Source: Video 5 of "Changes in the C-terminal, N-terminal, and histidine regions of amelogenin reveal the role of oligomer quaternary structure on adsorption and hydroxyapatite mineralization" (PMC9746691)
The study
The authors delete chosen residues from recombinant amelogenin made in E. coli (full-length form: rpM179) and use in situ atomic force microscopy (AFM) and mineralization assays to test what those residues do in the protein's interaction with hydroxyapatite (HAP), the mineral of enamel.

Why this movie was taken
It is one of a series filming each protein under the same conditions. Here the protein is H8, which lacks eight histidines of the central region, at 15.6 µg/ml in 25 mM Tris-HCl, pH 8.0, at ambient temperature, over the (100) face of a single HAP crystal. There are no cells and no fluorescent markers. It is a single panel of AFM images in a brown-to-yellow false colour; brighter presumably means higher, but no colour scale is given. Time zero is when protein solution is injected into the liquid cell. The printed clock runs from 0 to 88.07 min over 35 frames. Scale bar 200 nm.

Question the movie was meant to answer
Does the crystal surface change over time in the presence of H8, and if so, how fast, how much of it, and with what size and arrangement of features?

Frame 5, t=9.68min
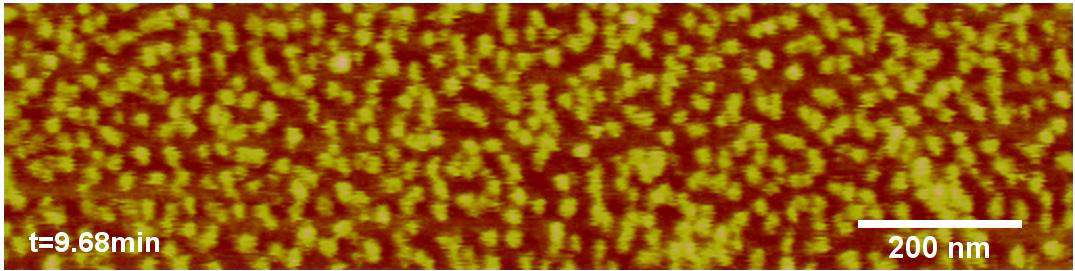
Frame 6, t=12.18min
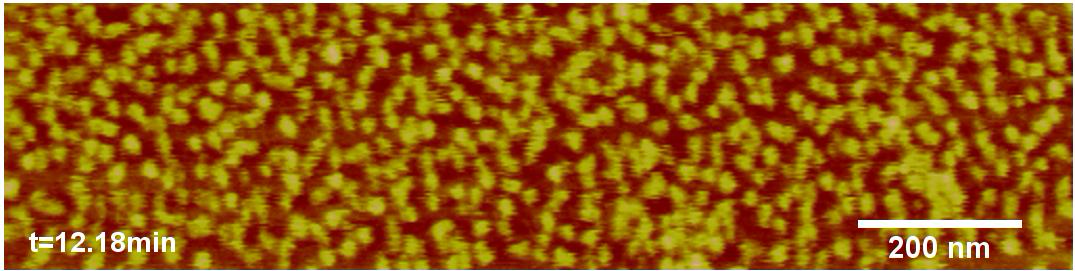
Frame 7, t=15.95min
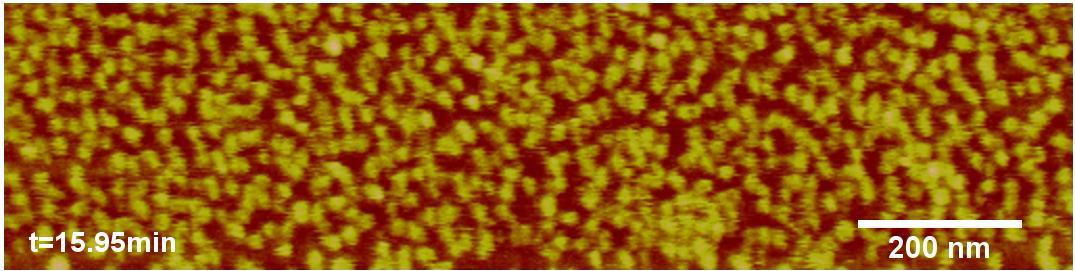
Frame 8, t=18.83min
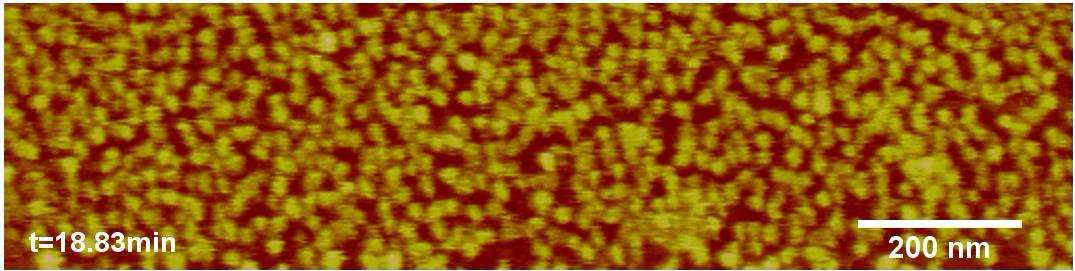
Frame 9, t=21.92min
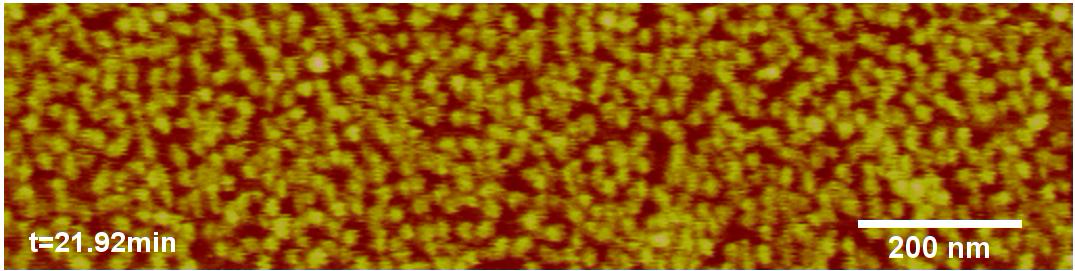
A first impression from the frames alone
Deleting eight histidines goes with faster, denser adsorption on HAP. Seen: H8 covers nearly half the face by 9.68 min. The summary gives full-length rpM179 at the same concentration as about 7% at 12 min and 25-30% at 90 min. A deletion might be expected to weaken binding or do nothing, yet here it goes with more binding. At pH 8 histidines are mostly uncharged, so losing positive charge is unlikely to be the main cause. Inference: the histidine stretch may help full-length protein stay self-assembled in solution, or shield its mineral-binding ends, so H8 offers more small, adhesive units. A different crystal, crystal history or active concentration could also explain it, since each protein is represented by one area.

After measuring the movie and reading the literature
Enamel protein lacking eight histidines coats mineral faster
In the movies, a tooth-enamel protein missing eight histidines covers a mineral crystal several times faster than the full-length protein at low concentration, a difference the source paper already plots and explains, and which largely disappears at high concentration.

What could not be tested comes first: no two proteins were filmed on one crystal, and no movie opened repeats a protein at the same dose, so the cause of the difference is untested here.

What is seen is clear. Both H8 movies opened (2 of 2) outpace the one rpM179 movie. At 15.6 ug/ml H8, amelogenin without eight histidines, covers 43.5% of the hydroxyapatite face at 9.68 min, while the full-length protein covers 7.6% at 11.78 min and 27.6% at 87 min. Thresholds and image strips do not overlap, and growth rates with a free intercept differ about twelvefold. H8 at half the dose, on a different stepped area, reaches 45% at 9.63 min.

Some measurements go the other way. The H8 movie shows a contrast jump between frames 4 and 5 that inflates the 9.68 min value; before it the excess is four- to fivefold. Late particle numbers differ only modestly (1466 against 1166 per um2). My thresholding understates closed films.

The effect is not a plain histidine effect. Of four deletion proteins filmed and measured at 15.6 ug/ml, three rise (H8, H2, and SEKR, which lacks no histidine) and H3, which lacks three histidines, falls far below the full-length protein.

The source paper contains all this. Figure 3A plots H8 at about 73% and rpM179 at about 30%. The authors propose that weaker protein-protein contacts make smaller oligomers of altered structure, perhaps exposing the C-terminus. Smaller size is measured (8.6 against 12.7 nm); exposure is hypothesis. Since H3 oligomers are equally small and adsorb least, size alone fails, and the fitted binding energies overlap within error.

The reader's interpretation is partly supported. Charge is indeed a poor predictor, and unmasked binding ends match the authors' idea. That histidines hold the full-length protein together in solution fits poorly with larger H8 nanospheres, 47 against 22 nm, though that method works at higher doses and misses oligomers.

Two limits apply. The rpM179 data come from a 2019 study, though equilibrium coverages average at least three experiments. And the advantage is confined to low dose: at 125 ug/ml rpM179 and H8 are both nearly fully covered within minutes, and Figure S5A shows the order level or reversed at the two higher doses.

One lead, that H8's rate does not fall at half dose, depends on the method and has one movie per dose. The finding is real, already published, and of low remaining interest.

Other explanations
Shares are for the main cause and overlap. 
1. Histidines keep full-length protein assembled in solution, so H8 supplies more free small units (the reader's idea): about 15%. For: smaller adsorbed oligomers. Against: light scattering gives larger H8 nanospheres, 47 against 22 nm, and 430 nm for H2, the fastest; this was measured at 62.5-500 ug/ml and does not detect oligomers, so it is not decisive. 
2. Different crystal, session or active concentration: about 15%. For: rpM179 data and movie come from Tao et al. 2019; H8 at half dose was no slower, so dose does not predict rate between single runs. Against: replicated equilibrium coverages, UV-vis concentrations, largely clean starting faces for both proteins, and 2 of 2 H8 movies. 
3. Display, tip or threshold artefact for the whole difference: under 3%. For: H8 contrast jump at frame 5. Against: gap present before it, and three threshold tests. 
4. Any deletion raises adsorption: under 5%. For: SEKR and H2 also rise. Against: H3 (movie) and Delta (Fig 3A) fall below rpM179.

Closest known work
PMC9746691 (opened, source paper) is the nearest: same proteins, movies, comparison and an overlapping explanation. What is left as new: nothing in the observation; the reader's solution-assembly version is only a variant of the authors' hypothesis. PMC3184955 (opened at passages): defines the histidine-rich central region (AA46-125) and nanosphere assembly of amelogenin; no histidine deletion or HAP coverage measurement in the passages seen. Tao et al. 2019 (source of the rpM179 data): not found by search, not opened. PMC4109566 (not opened): amelogenin adsorbed on HAP and its proteolysis; no histidine deletion in the opening seen.

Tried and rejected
Late Otsu coverage: rejected, because in a closed film it splits particle tops from gaps (52% against published 73%). Fixed absolute colour threshold: rejected as main measure because every frame is levelled to the same mean. Step above substrate mode: used for H8, rpM179 and SEKR; rejected for H2 after frame 4, where the mode jumps to the film. Scale bar: first detection caught borders; redone at 162-164 px for five movies, while rpM179 read 92 px because its thin bar is broken up; the sheet shows a bar of similar relative length, so 163 px was used; this affects density only. Particle height from colour: not used, since the contrast jump at frame 5 makes it unreliable. One script crashed on printing and was rerun.

